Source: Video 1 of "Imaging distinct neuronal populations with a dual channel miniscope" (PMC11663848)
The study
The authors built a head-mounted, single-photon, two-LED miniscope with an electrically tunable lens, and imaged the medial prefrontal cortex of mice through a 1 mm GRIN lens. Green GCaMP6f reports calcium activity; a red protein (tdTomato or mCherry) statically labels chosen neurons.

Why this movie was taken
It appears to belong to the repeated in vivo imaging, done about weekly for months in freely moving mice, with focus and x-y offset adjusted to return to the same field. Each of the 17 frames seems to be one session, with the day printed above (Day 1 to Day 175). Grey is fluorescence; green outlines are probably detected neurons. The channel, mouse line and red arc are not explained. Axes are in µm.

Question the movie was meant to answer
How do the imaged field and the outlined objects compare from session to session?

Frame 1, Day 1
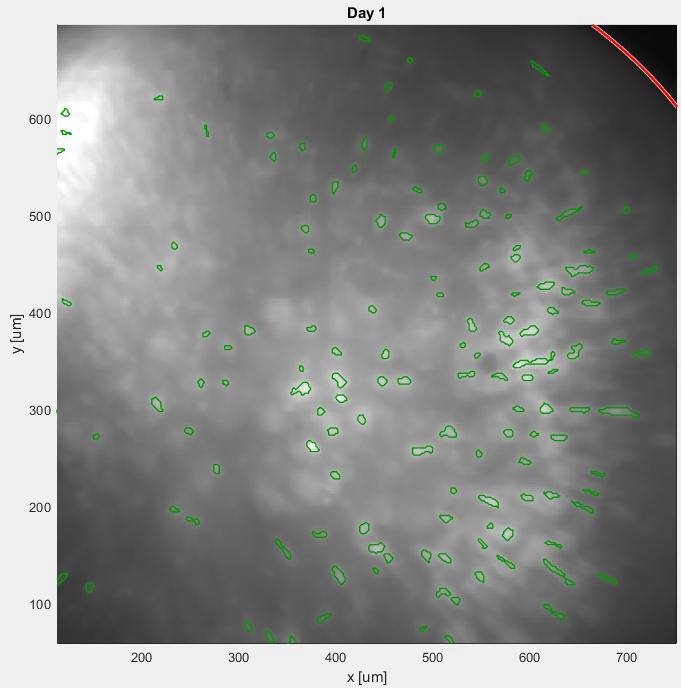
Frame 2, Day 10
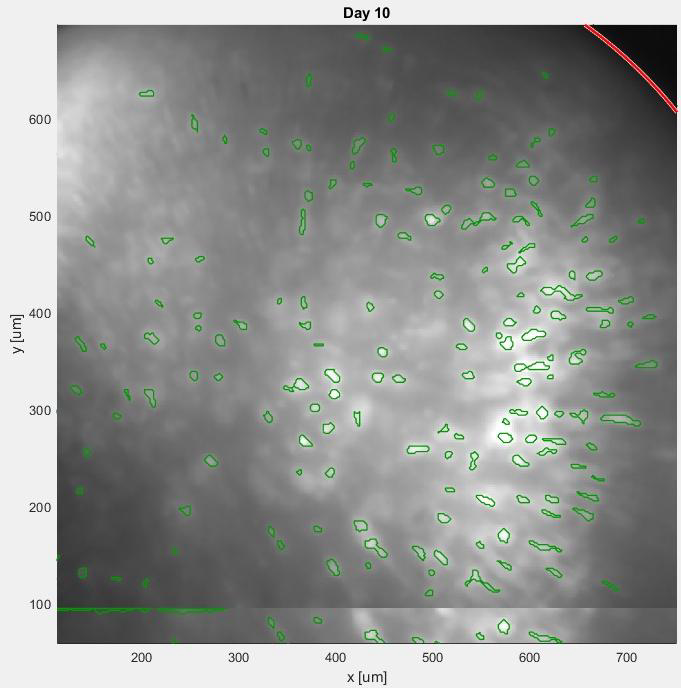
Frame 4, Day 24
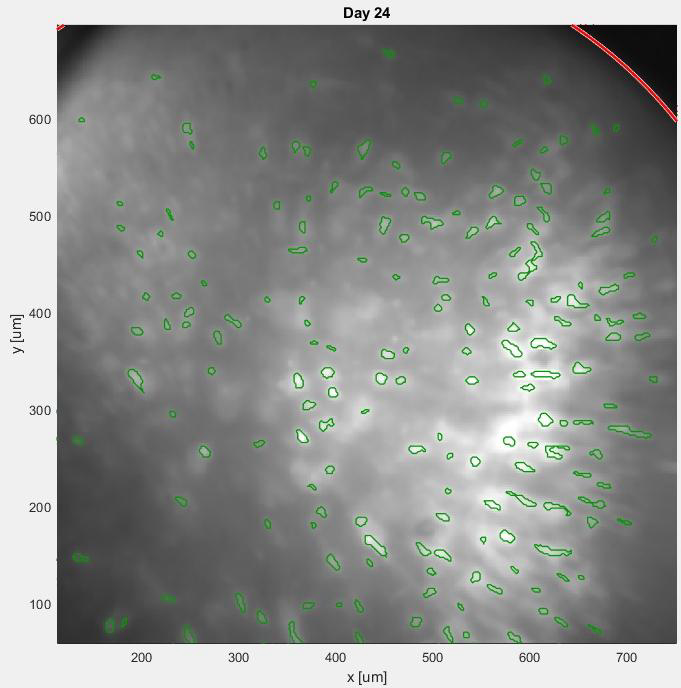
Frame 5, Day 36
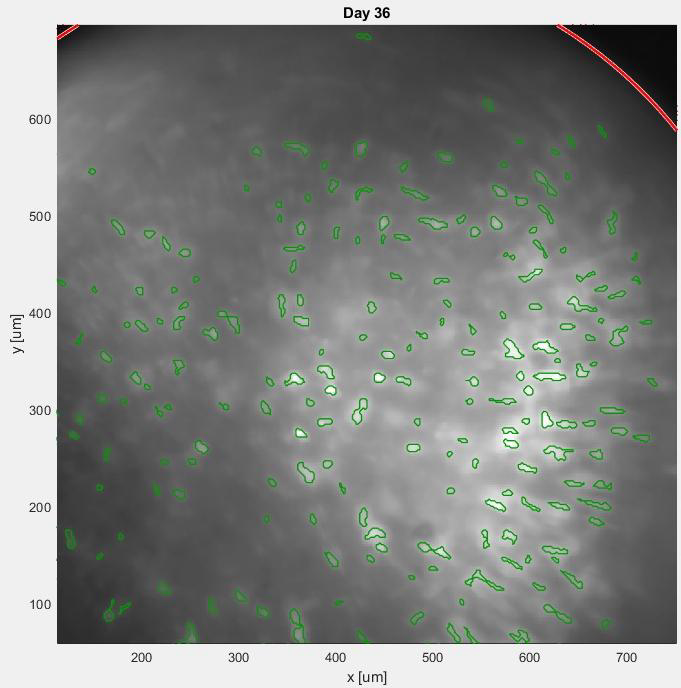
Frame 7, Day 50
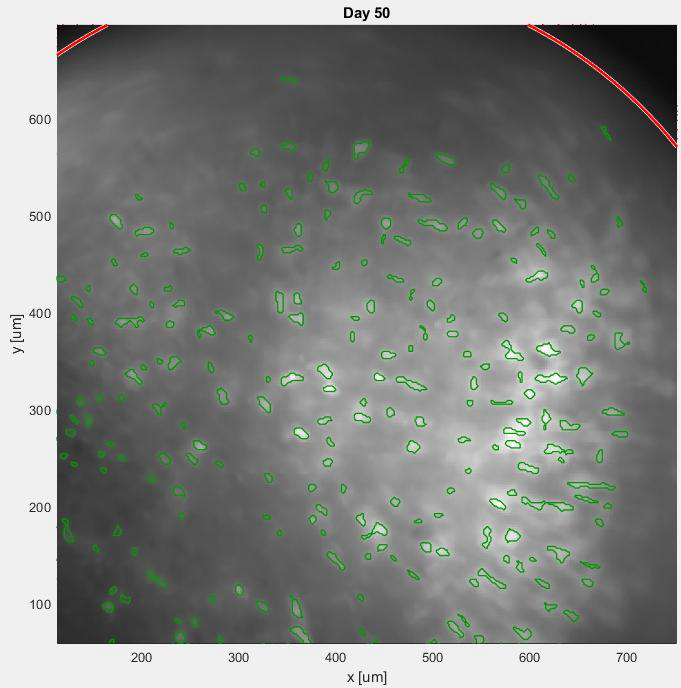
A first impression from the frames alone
Neurons spread outward while the lens margin moves inward. From Day 1 to Day 36, cells on both flanks move outward and the field turns by about 3° in all, fastest at first. The central pair stays almost still. Over Days 1-56 the apparent lens margin advances inward by tens of micrometres, and the cells do not follow. Scope refitting or recentring would carry margin and cells together, and a single magnification increase would push both outward. The opposite signs leave three options: real slip or relaxation of tissue against the implanted lens, an optical change that depends on depth, or shifting vignetting. Only part of the margin is visible, and both visible ends move the same way, so a sideways shift of the aperture is as likely as a shrinking one. Settling after implantation is a guess, but the mismatch makes a one-cause explanation harder.

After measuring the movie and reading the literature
Labelled brain cells stretch one way; margin misleads
In one mouse, over about eight weeks, the pattern of labelled brain cells seen through an implanted lens stretched about 11–13% along one direction, shrank about 5% across it and turned about 3°, for reasons the movie cannot settle, while the red 'lens margin' that seemed to move the opposite way is a fixed-size circle re-placed in whole camera-pixel steps.

What could not be tested comes first: there are no raw frames, focus or offset logs, tilt control or second mouse, so the cause of the cell movement is inferred.

The movie follows red-labelled prefrontal neurons, apparently in one mouse, through an implanted GRIN lens over 17 sessions. The first reader saw flank neurons spread outward, the field turn by 3°, and the lens margin move inward, and took the opposite signs as a puzzle.

The neurons do move. Session-to-session matching gives a rotation of 2.7° by Day 36 and 3.3° by Day 56. The 'spread' is not isotropic: the field lengthens about 11–13% along a near-horizontal axis and shortens about 5% across it. With this warp 31% of Day 1 outlines land on a Day 56 outline (46 matched cells), against 11% for rigid motion and 7% by chance. Most outlines have no partner, and the left flank contributes only 4 cells.

The margin is another matter. The arc has constant radius; only its height changes, in 16 of 16 steps by whole multiples of 1.88 µm, about one camera pixel. It is best read as a fixed circle re-placed by an integer offset while frames stay centred on the cells, as the Methods suggest. In Figure 3A it is the same at all depths on a day and lower on day 112. The true dark edge moved with it to Day 36, nearly stopped until Day 56 while the arc went on, then moved again. The opposite-sign argument loses most of its force.

The shape change remains. Focus is a weak explanation: a bead scan over about 600 µm changed scale by a few percent with little rotation, and planes 70 µm apart show by-eye shifts up to about 10 µm. Streak direction did change during the early weeks, as focus change would cause, but it partly reverted while the stretch stayed. Gradual misalignment of scope and lens is the main rival: arc offset, rotation and stretch slow together near Day 56, and rotation reverses by 1.7° by Day 175. Nor is there a clean plateau; stretch creeps on to 16.5%. Tissue deformation is my leading reading at about 0.4, misalignment close behind.

The paper mentions focal drift and changes in brain structure but measures neither. Non-rigid misalignment growing between miniscope sessions is known; what is left as new is the size, axis and time course in one animal. Practical lesson: rigid registration to Day 1 fails here, and the drawn arc is not a safe lens landmark.

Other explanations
(a) Gradual tilt or lateral shift between scope and lens, or re-seating, about 0.35. FOR: common slowing near Day 56; late reversal of rotation. AGAINST: 18% axis difference needs about 30° by simple obliquity (inference); measured grid distortion only 1.6% at 320 µm. No tilt control exists.
(b) Focus change alone, about 0.15. FOR: right-flank radial index fell 0.62 to 0.20–0.25 between Day 1 and Day 56, mostly Days 24–36, while stretch grew; single beads shift up to 13–17 µm at the extreme defocus. AGAINST: bead scale change about -1 to +2% (green), up to +4% in the last blurred red frame, over about 600 µm, rotation under 0.4°; Figure 3A planes 70 µm apart show by-eye shifts up to about 10 µm, which could be 1–3%; the index returned to 0.40–0.55 at Days 77–99 while the stretch stayed, though it dipped again to 0.23–0.26 at Days 113–119.
(c) One isotropic magnification change: rejected as sole cause, one axis shrinks.
(d) Rigid refitting: explains only turn and shift.
(e) Matching artefact: unlikely by nulls, but only 4 left-flank matches.
(f) Shrinking aperture: drawn arc has constant radius; the real dark edge did move, cause unknown.

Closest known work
Nearest opened: PMC11992088 (CaliAli, passages opened): in one-photon miniscope sessions a substantial portion of inter-session misalignments are non-rigid and grow with the gap, tested to 99 days. Same kind of effect. Left as new here: its size and axis in one mouse with a static label, a coherent near-uniform anisotropic strain that slows.
PMC9142688 (PatchWarp, abstract only): slow distortion corrected by patchwise affine warps in two-photon imaging.
PMC9537509 (same group's earlier scope, passages opened): rotating focus parts may cause registration issues; no deformation measured.
PMC12068630 (GRIN implantation protocol, passages opened): no such deformation in the passages read.
PMC6538613 (GRIN time course in injury, passages opened): same axons over weeks; no such strain in the passages searched.

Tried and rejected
Free-radius circle fits to the one-ended arcs of Days 1–17 were ill-conditioned, so radius was fixed. Direct matching from Day 1 without a starting warp failed or disagreed: similarity scale -0.9, -1.2, -1.0% for Days 17, 24, 36 with rms 8–13 px, and 8 patches for Day 56; sessions were therefore chained, then rechecked with contours and nulls. A similarity-only fit cannot show anisotropy. Quadratic terms gave no gain (rms 3.03 to 2.99 px, n=46). Normalised edge at upper left not measurable; absolute-grey edges in a check used there. One script returned no output and was rerun. Figure pixels could not be loaded, so Figure 3 comparisons are by eye.

